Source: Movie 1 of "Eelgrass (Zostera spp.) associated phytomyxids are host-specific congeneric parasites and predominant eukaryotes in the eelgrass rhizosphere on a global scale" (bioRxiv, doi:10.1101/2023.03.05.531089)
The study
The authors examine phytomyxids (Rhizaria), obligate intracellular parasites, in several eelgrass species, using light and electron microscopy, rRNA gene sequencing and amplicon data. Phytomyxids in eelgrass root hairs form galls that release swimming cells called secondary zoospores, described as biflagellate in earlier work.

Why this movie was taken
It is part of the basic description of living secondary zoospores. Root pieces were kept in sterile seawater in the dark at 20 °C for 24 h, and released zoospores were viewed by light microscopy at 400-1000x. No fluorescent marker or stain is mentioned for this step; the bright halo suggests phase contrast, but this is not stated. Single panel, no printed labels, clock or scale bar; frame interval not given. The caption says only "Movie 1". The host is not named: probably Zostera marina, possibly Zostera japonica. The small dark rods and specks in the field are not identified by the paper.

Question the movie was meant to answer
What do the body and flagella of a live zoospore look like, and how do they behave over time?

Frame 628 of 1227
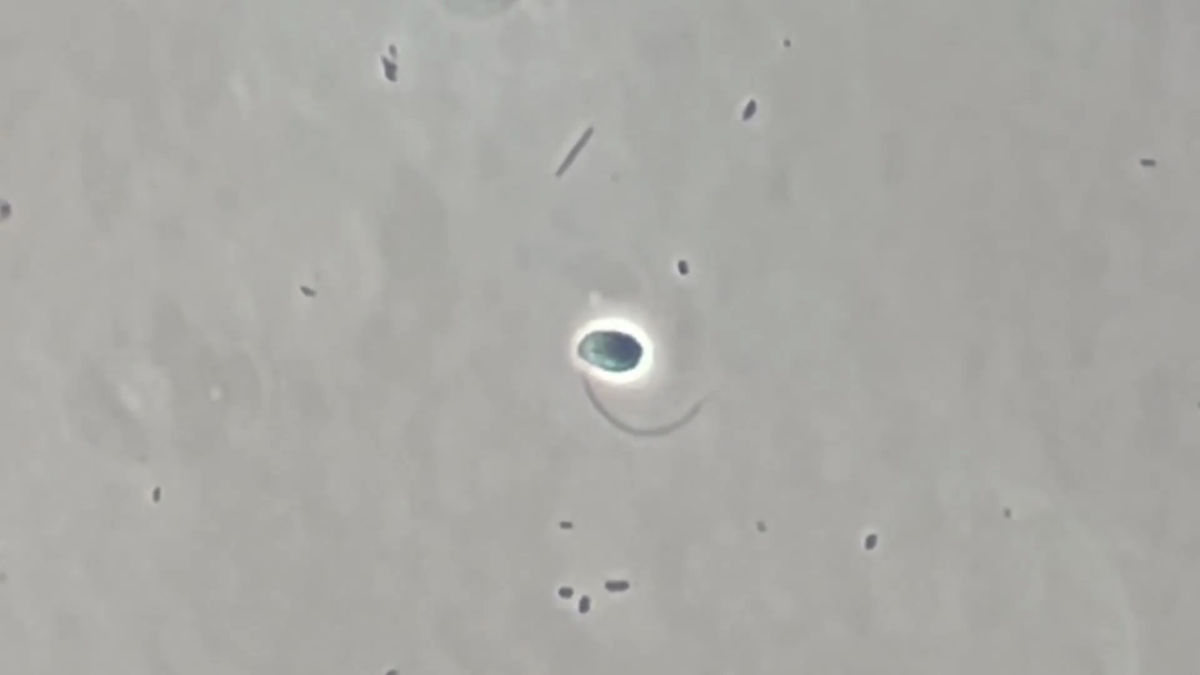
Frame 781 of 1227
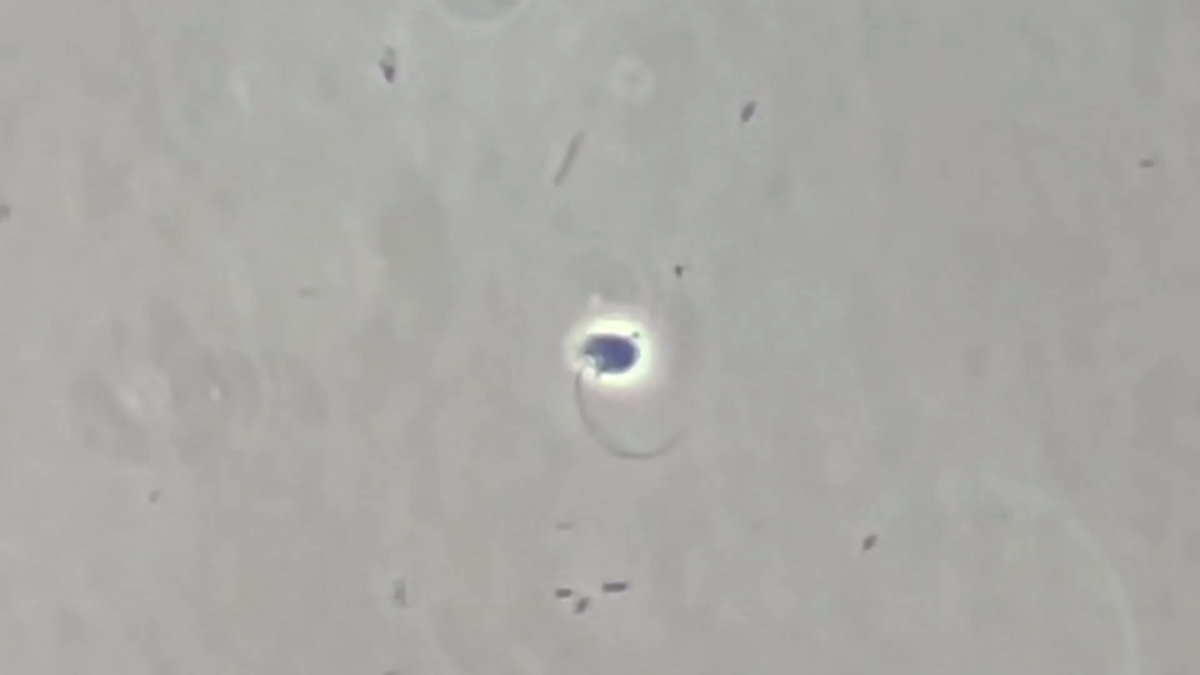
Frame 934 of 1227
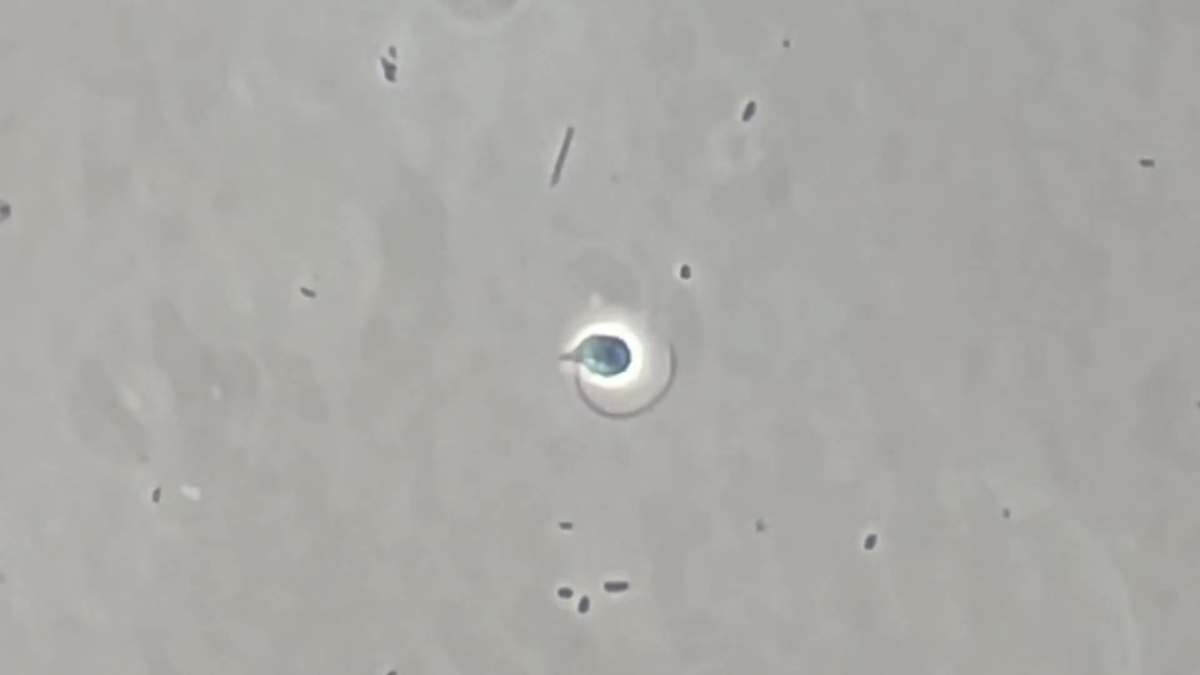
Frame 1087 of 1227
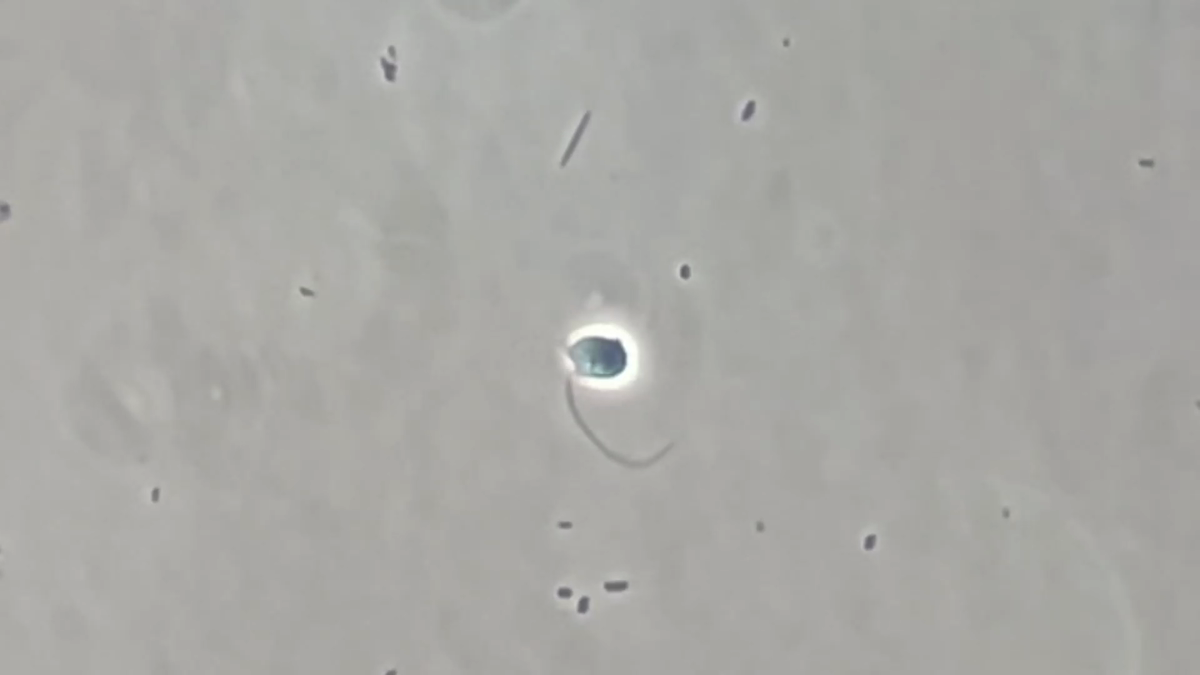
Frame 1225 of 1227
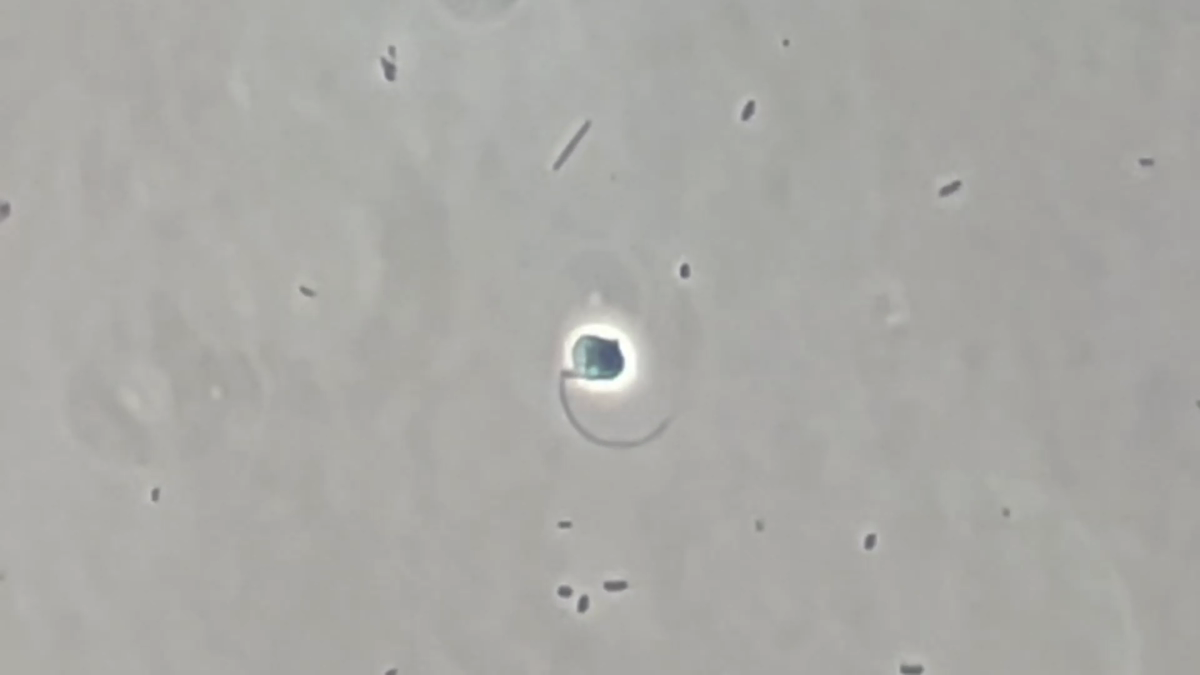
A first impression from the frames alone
A short projection appears, persists, then vanishes in about thirty frames. Seen: the lighter end is blunt at 805. By 875 it carries a thin dark projection drawn from a tapered neck. The projection is still there at 1050, is nearly gone by 1085, and the end is blunt again by 1120. It sticks out past the shaft of the long flagellum and does not visibly beat. Known: earlier work describes these zoospores as biflagellate with unequal flagella. Inference: it could be the short flagellum swinging in and out of the image plane, a cytoplasmic neck or adhesive process, or a beak from which the long flagellum itself arises. The taper favours drawn-out cytoplasm. The position favours a flagellum. It appeared during refocusing, so its onset was not seen.

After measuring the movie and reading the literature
A second, short rod appears on one zoospore
One filmed swimming cell of an eelgrass parasite shows a thin rod beside its long flagellum that slowly lengthens, then swings up and disappears; the rod is real and may be the known short second flagellum, but a retractable cell process is not ruled out.

What the rod is cannot be settled here: there is no focal series, label or clock, and it first appeared out of focus. What follows concerns one cell and one episode.

The zoospore is held in place and slowly bends one long flagellum. At frames 784-800 its lighter end is blunt; when focus returns at 853-856 a thin rod stands there on a short neck. Its tip is free and lies well to the left of the long flagellum's shaft, so in this interval it is not simply that flagellum's base.

The first reader saw it appear, persist and vanish. That is right in outline, with two changes. The rod lengthens: measured from the cell's own neck, from about 21 to 31 pixels between frames 880 and 1060 (r=0.95). My earlier, steeper figure was inflated by drift of the cell. It then tilts upward by some 40 degrees and is gone within about 30 frames, while specks on the slide stay equally sharp; loss of focus did not remove it. Nor does the end then stay blunt. From about frame 1105 a second dark rod grows some 20 pixels away, at the root of the long flagellum. Whether this is the same appendage, or that root itself, cannot be decided.

The taper that suggested cytoplasm to the first reader belongs to the neck; beyond it the rod is about as wide as the long flagellum, though both are near the optical limit.

The short anterior flagellum is the best reading, at about 55 percent. The paper shows it in fixed cells and says it was difficult to observe in this movie. The rod reaches about 19 percent of the visible long flagellum, near the 18 percent reported for the Z. japonica parasite but well below the 32 percent for that of Z. marina, the likelier host. Several results speak against it: the slow growth, darkness along the rod doubling as it lengthens, no visible beat, the displaced second rod and the reshaping of the cell end. A cytoplasmic process that extends and retracts stays at about 30 percent; cells inside the gall in Movie 4 change shape too.

The one free zoospore, in Movie 2, gives no clear repeat, only an ambiguous stub; the galls in Movies 3 and 4 do not resolve flagella. The short flagellum is already in print. What remains is a short time course in one cell, worth repeating with a focal series.

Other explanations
1. Drawn-out cytoplasm (neck, filopod or adhesion process) that extends and retracts: about 30%. For: near-linear lengthening with rising darkness; broad neck; reshaping of the end; small spikes and corners elsewhere on this cell; shape-changing, sometimes pointed cells in Movie 4. Against: even thin width beyond the neck; flagellar site; it swings as well as shortens; it does not draw visibly on the body, whose neck-to-far-edge length falls only from 53.0 to 50.7 px.
2. Root of the long flagellum or its beak: about 8% for 856-1090. Against: tip is free and well left of the shaft. For the later rod (1105-1225) this is a strong reading, since its tip meets the shaft at a right angle; not separable there.
3. Attached bacterium or debris: about 5%. Bacteria abound, and arrival could be hidden in the focus sweep; against, it is continuous with a cellular neck and lengthens, and nothing is seen to leave.
4. Focus, halo or compression artefact: about 2%; cannot explain loss at steady focus.

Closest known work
Nearest opened: the source preprint 10.1101/2023.03.05.531089 (passages, Figs 1-3): same organism, short flagellum shown fixed and called hard to see in this very movie. Left as new: only the time course in one live cell, of uncertain identity.
PMC5673062 (opened, passages; Maullinia braseltonii): says phytomyxids share zoospores with two anterior flagella of unequal size; zoospores were not seen there.
PMC8921600 (opened, passages; Spongospora subterranea): biflagellate zoospores with bipolar short and long flagella, swimming filmed at 59.94 fps; the passages read do not describe the short flagellum entering or leaving view.
PMC10953367, PMC9751365 (opened, passages): nothing on short-flagellum behaviour. PMC9068220 (Phytophthora; abstract only): two opposite beating flagella, unrelated group.
Searches: checks. Elliott et al. 2019 was not read.

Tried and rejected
Length slope of 9.4 px per 100 frames withdrawn: it used a fixed starting pixel while the cell drifted; cell-relative slope is 6.4. In a check the first three frames (859-868) gave a false neck and were left out of the fit. Polar control sector at 100° crossed body and halo, so its tip radii were useless. First drift run crashed in its second half (drift values stand). First speck-focus window missed the specks (corrected). Halo-closed segmentation failed at 865 and 901. Automatic skeletons mixed body and flagellum. Beat frequency not tested: every third frame is kept and the interval is unknown. A full frame-by-frame count of second appendages in Movie 2 was not made; crops were sampled.

